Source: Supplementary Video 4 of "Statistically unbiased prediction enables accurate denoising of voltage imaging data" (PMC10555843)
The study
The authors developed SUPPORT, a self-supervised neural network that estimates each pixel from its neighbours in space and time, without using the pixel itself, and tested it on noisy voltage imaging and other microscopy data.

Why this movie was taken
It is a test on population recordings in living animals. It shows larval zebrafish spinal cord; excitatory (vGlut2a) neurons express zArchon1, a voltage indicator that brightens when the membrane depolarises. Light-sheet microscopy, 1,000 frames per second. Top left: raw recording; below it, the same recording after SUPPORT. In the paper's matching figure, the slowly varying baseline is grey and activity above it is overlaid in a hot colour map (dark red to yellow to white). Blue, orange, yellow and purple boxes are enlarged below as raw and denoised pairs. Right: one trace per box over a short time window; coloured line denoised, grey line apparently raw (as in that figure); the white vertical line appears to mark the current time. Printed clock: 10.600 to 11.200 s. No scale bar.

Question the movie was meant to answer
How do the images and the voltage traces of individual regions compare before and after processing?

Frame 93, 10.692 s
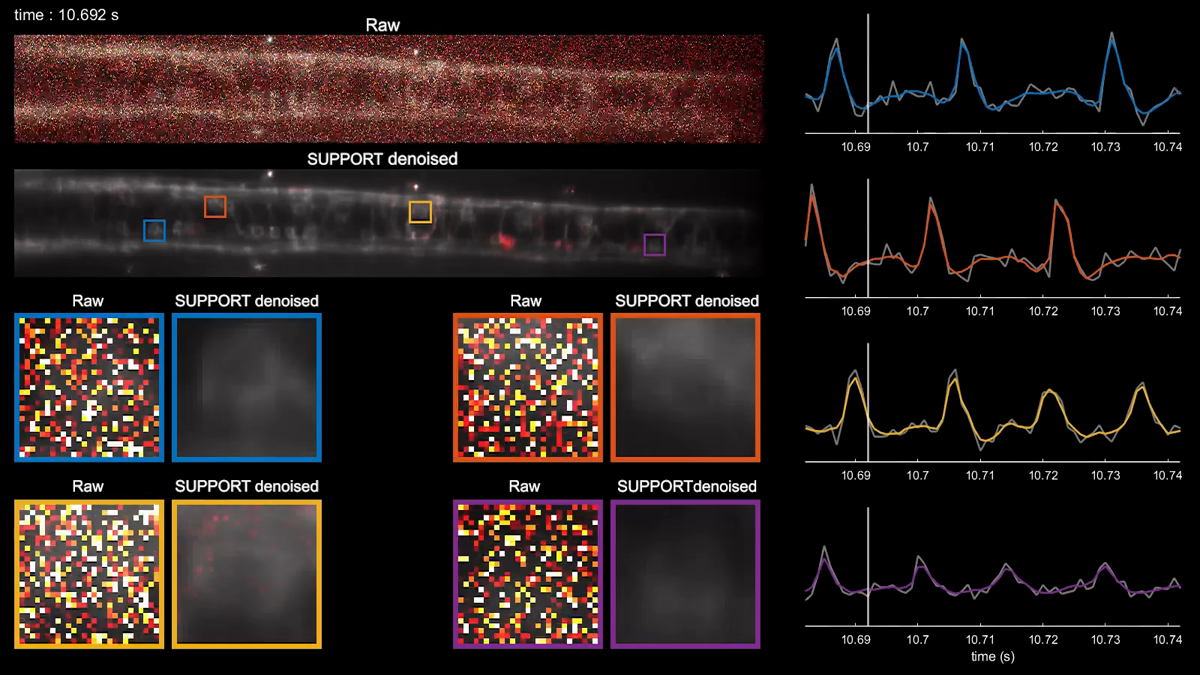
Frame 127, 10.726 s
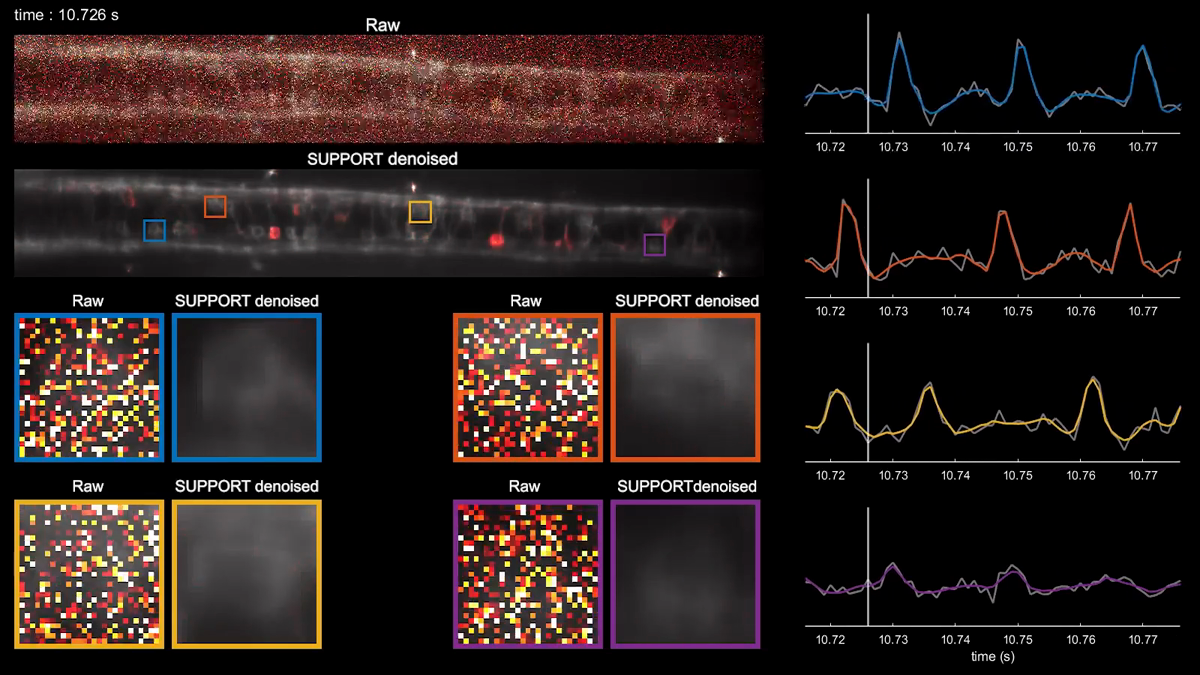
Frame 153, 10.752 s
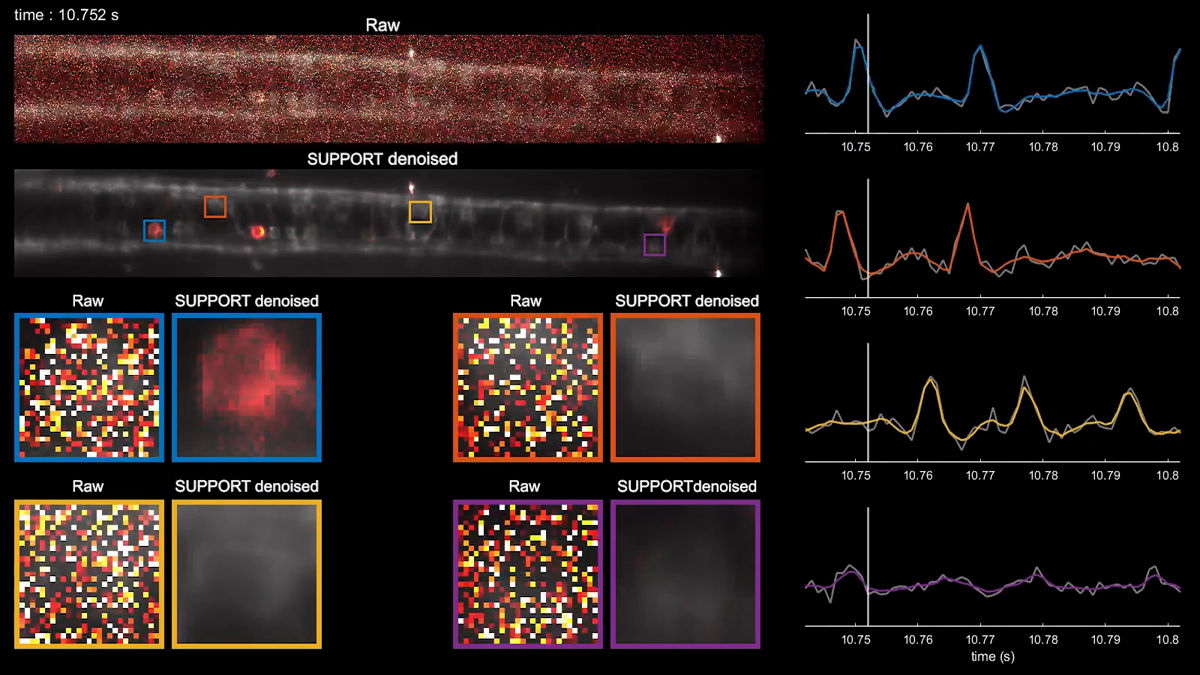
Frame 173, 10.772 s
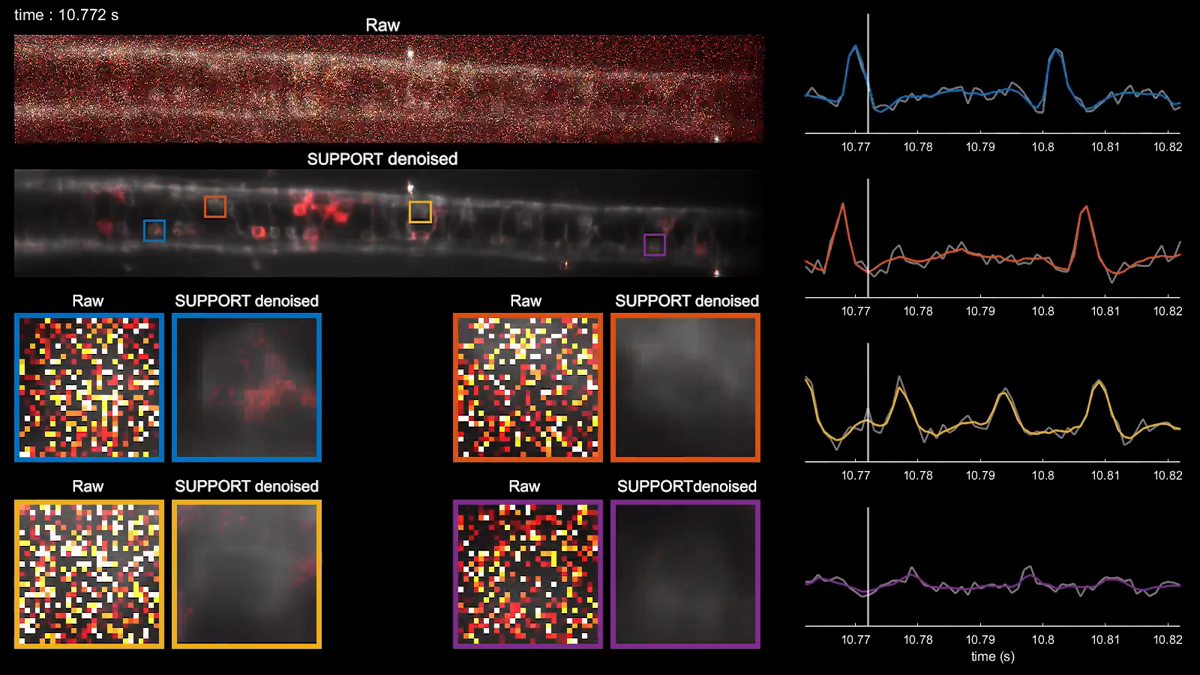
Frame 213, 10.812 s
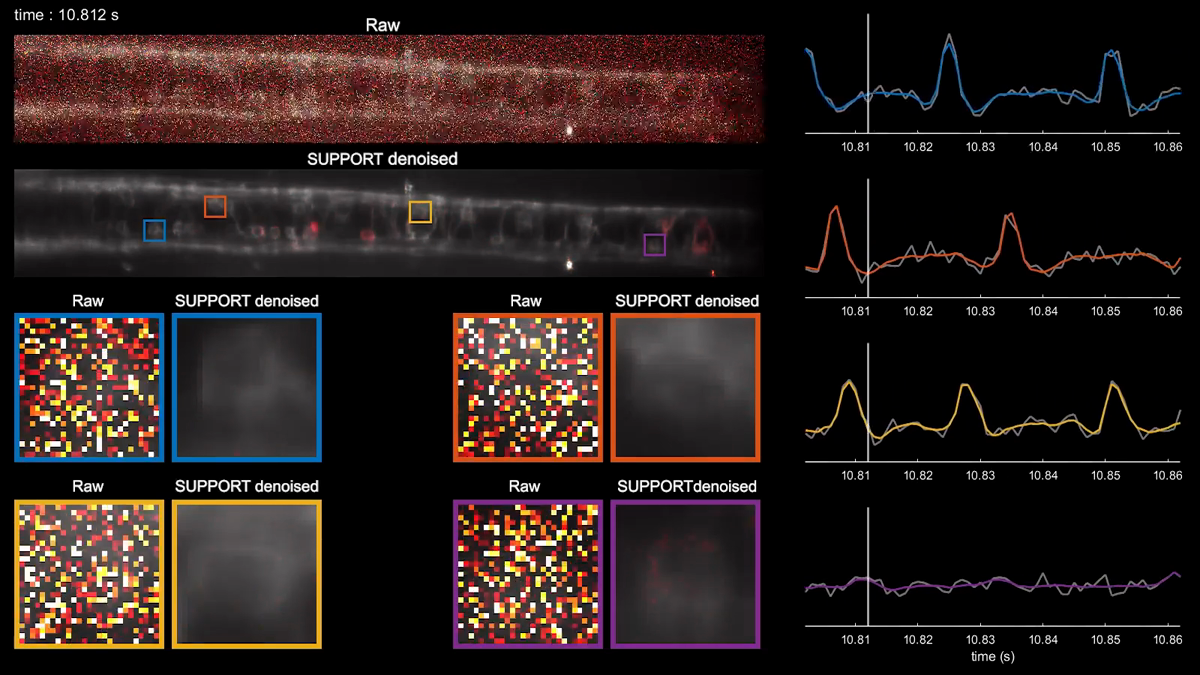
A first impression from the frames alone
Broad volleys recruit cells near both bands together, and their order along the cord is not fixed. Seen: 19 of 22 followed neurons fire within about 12 ms near 10.685 s, and other volleys (10.889, 10.943, 11.107, 11.187 s) also span the cord. One volley is roughly tailward (orange 11.064, yellow 11.075, then tailward cells by 11.078 s). Another starts tailward (cells between yellow and purple at 11.182-11.184 s, then orange and yellow at 11.186-11.188 s). Established knowledge: swimming bursts alternate between sides and progress toward the tail. Inference: either the bands are not left and right, or this is a co-active state rather than ordinary swimming, or the cells include types not locked to the motor wave.

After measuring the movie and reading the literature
Swim neurons fire together without a fixed order
In one 0.6-second burst of activity, 22 excitatory neurons in two rows of a fish spinal cord fired rapidly with only very weak shared timing and no detectable order along the cord, so most of the apparent cord-wide volleys are chance overlap of fast spike trains.

What cannot be tested comes first: there is no motor nerve record, stated orientation or cell marker in the material read, so swimming, left-right identity and cell type are inferred. Everything rests on 22 cells in one 0.6 s clip of one fish.

The first reader saw neurons beside both bright bands fire in cord-wide volleys with no fixed order. I extracted the 22 cells, 11 per row. The counts hold: 19 of 22 fire around 10.685 s, 14 to 17 at the other four times. But each cell fires fast, so a 12 ms window anywhere catches a median of 11, and 14 is the 75th percentile. Shifting whole spike trains by up to 16 ms gives an equally large best volley. One of five named volleys stands out, and it is the episode onset.

The cells are not fully independent. Pairs more than 38 um apart have a mean correlation near 0.06 against 0.01 expected; opposite-row pairs reach 0.048, and 0.035 with the onset removed (P=0.02). Nineteen or twenty of 22 lean positive, yet no excess of individual pairs is coupled. This is a faint shared drive, cause unknown, not a volley mechanism.

No order along the cord is detectable: 15 volley slopes take both signs and average to nothing. This is a limited negative. Over 0.36 mm a swimming delay may be only milliseconds, and a simulated delay is reliably found only if all cells follow it. A small correlogram peak at +2 ms with the caudal cell later is a hint the other way.

That the bands are dorsal and ventral is disfavoured, indirectly: facing bright particles outside both bands, segment-like spacing, bands about 36 um apart, and one cell whose active processes arch across.

If half or more of the cells followed an alternating rhythm, the rows would usually correlate negatively. They do not. A locked minority of up to about seven cells remains possible, and a post hoc 53.5 Hz signal in the lower row (P=0.01) is unexplained.

The nearest opened account describes ventral glutamatergic, putative V3 cells that fire in fictive swimming without regard to motor phase, beside oscillating cells that alternate and progress tailward. These data fit the first group; the identity is untested. The source paper plots episode-level co-activity (Fig. 5f), and its text and the supplementary figures for this dataset analyse no side or order.

Verdict: the numbers stand, most overlap is expected from fast trains, and missing alternation is a known kind of result. Weak correlation between rows is the only remnant, needing longer recordings with motor nerves.

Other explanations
1. Ordinary alternation in most cells. Against: correlation between rows is positive, with good power if half or more lock. Not excluded in a minority. Likelihood 0.05.
2. The bands are dorsal and ventral on one side. Against: paired particles and band spacing, both indirect. Cells of one side sharing a rhythm should then show a clear common phase; pooled vector strength is 0.12 (P=0.12). If the cells are not locked, timing cannot decide. Likelihood 0.10.
3. A co-active state (struggle, startle, common bilateral excitation) as main cause. For: the 10.68 s onset volley; small positive correlations across rows, P=0.006 with and 0.02 without the onset. Against: mean r is only 0.03-0.06 and no excess of individually coupled pairs. It can coexist with the best explanation as a minor component. Likelihood as main cause 0.10.
4. Display, light-scatter or denoising artefact. Against: raw traces in Fig. 5g carry the same kind of spikes; the excess survives removal of pairs within 38 um; cells peak at different times. A global frame flicker too small to see cannot be wholly excluded as the source of the weak correlation. Likelihood below 0.05 for the spikes.

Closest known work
Nearest opened: PMC13016137 (Böhm, Wang, Kawashima 2026 review), summarising Böhm et al., Neuron 2022 (PMC8989672, not openable). Same: zArchon1, light sheet, glutamatergic larval spinal neurons. Oscillating cells alternate left-right with a tailward delay; non-oscillating ventral putative V3 cells fire in swim episodes with spikes uniform over the motor cycle. Left as new: only a direct look at 22 cells at once, with a weak positive correlation between rows.
PMC8970435 (opened): V3 cells are swim-active with bilateral projections; ablation leaves coordination unaffected.
PMC11538346 (opened): volumetric spinal voltage imaging (pan-neuronal, with PTZ) with rhythmic and seemingly independent cells; says exact timing relations in single episodes had been out of reach.
PMC4183566 (opened): normal alternation and rostrocaudal delay in fictive swimming.
Xie et al. 2021 (data source): not found.

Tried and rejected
Volley maxima at 4, 8 and 12 ms against four nulls: the spread of coactivity exceeded every null with the onset included, the maximum mostly did not. Cross-correlograms by row, all pairs and within 150 px: no trough at 0 for opposite rows; small peaks at 0 to +4 ms, the largest z=3.4 at +2 ms for opposite-row pairs with the more caudal cell later. That hints at a slight tailward lag, but the mean same-row lag (0.25 ms) lies just inside its null and slopes are null. Population peak at 35 Hz: P=0.16-0.25 against jitter but 0.01-0.02 against train shifts. Pooled phase locking: upper P=0.06 at 34 Hz, lower P=0.01 at 53.5 Hz, all P=0.12; post hoc, and the rows disagree. My first draft called the cells nearly independent and the property already known; checks show a small but consistent positive correlation, so I narrowed both. A first statistics script returned nothing.

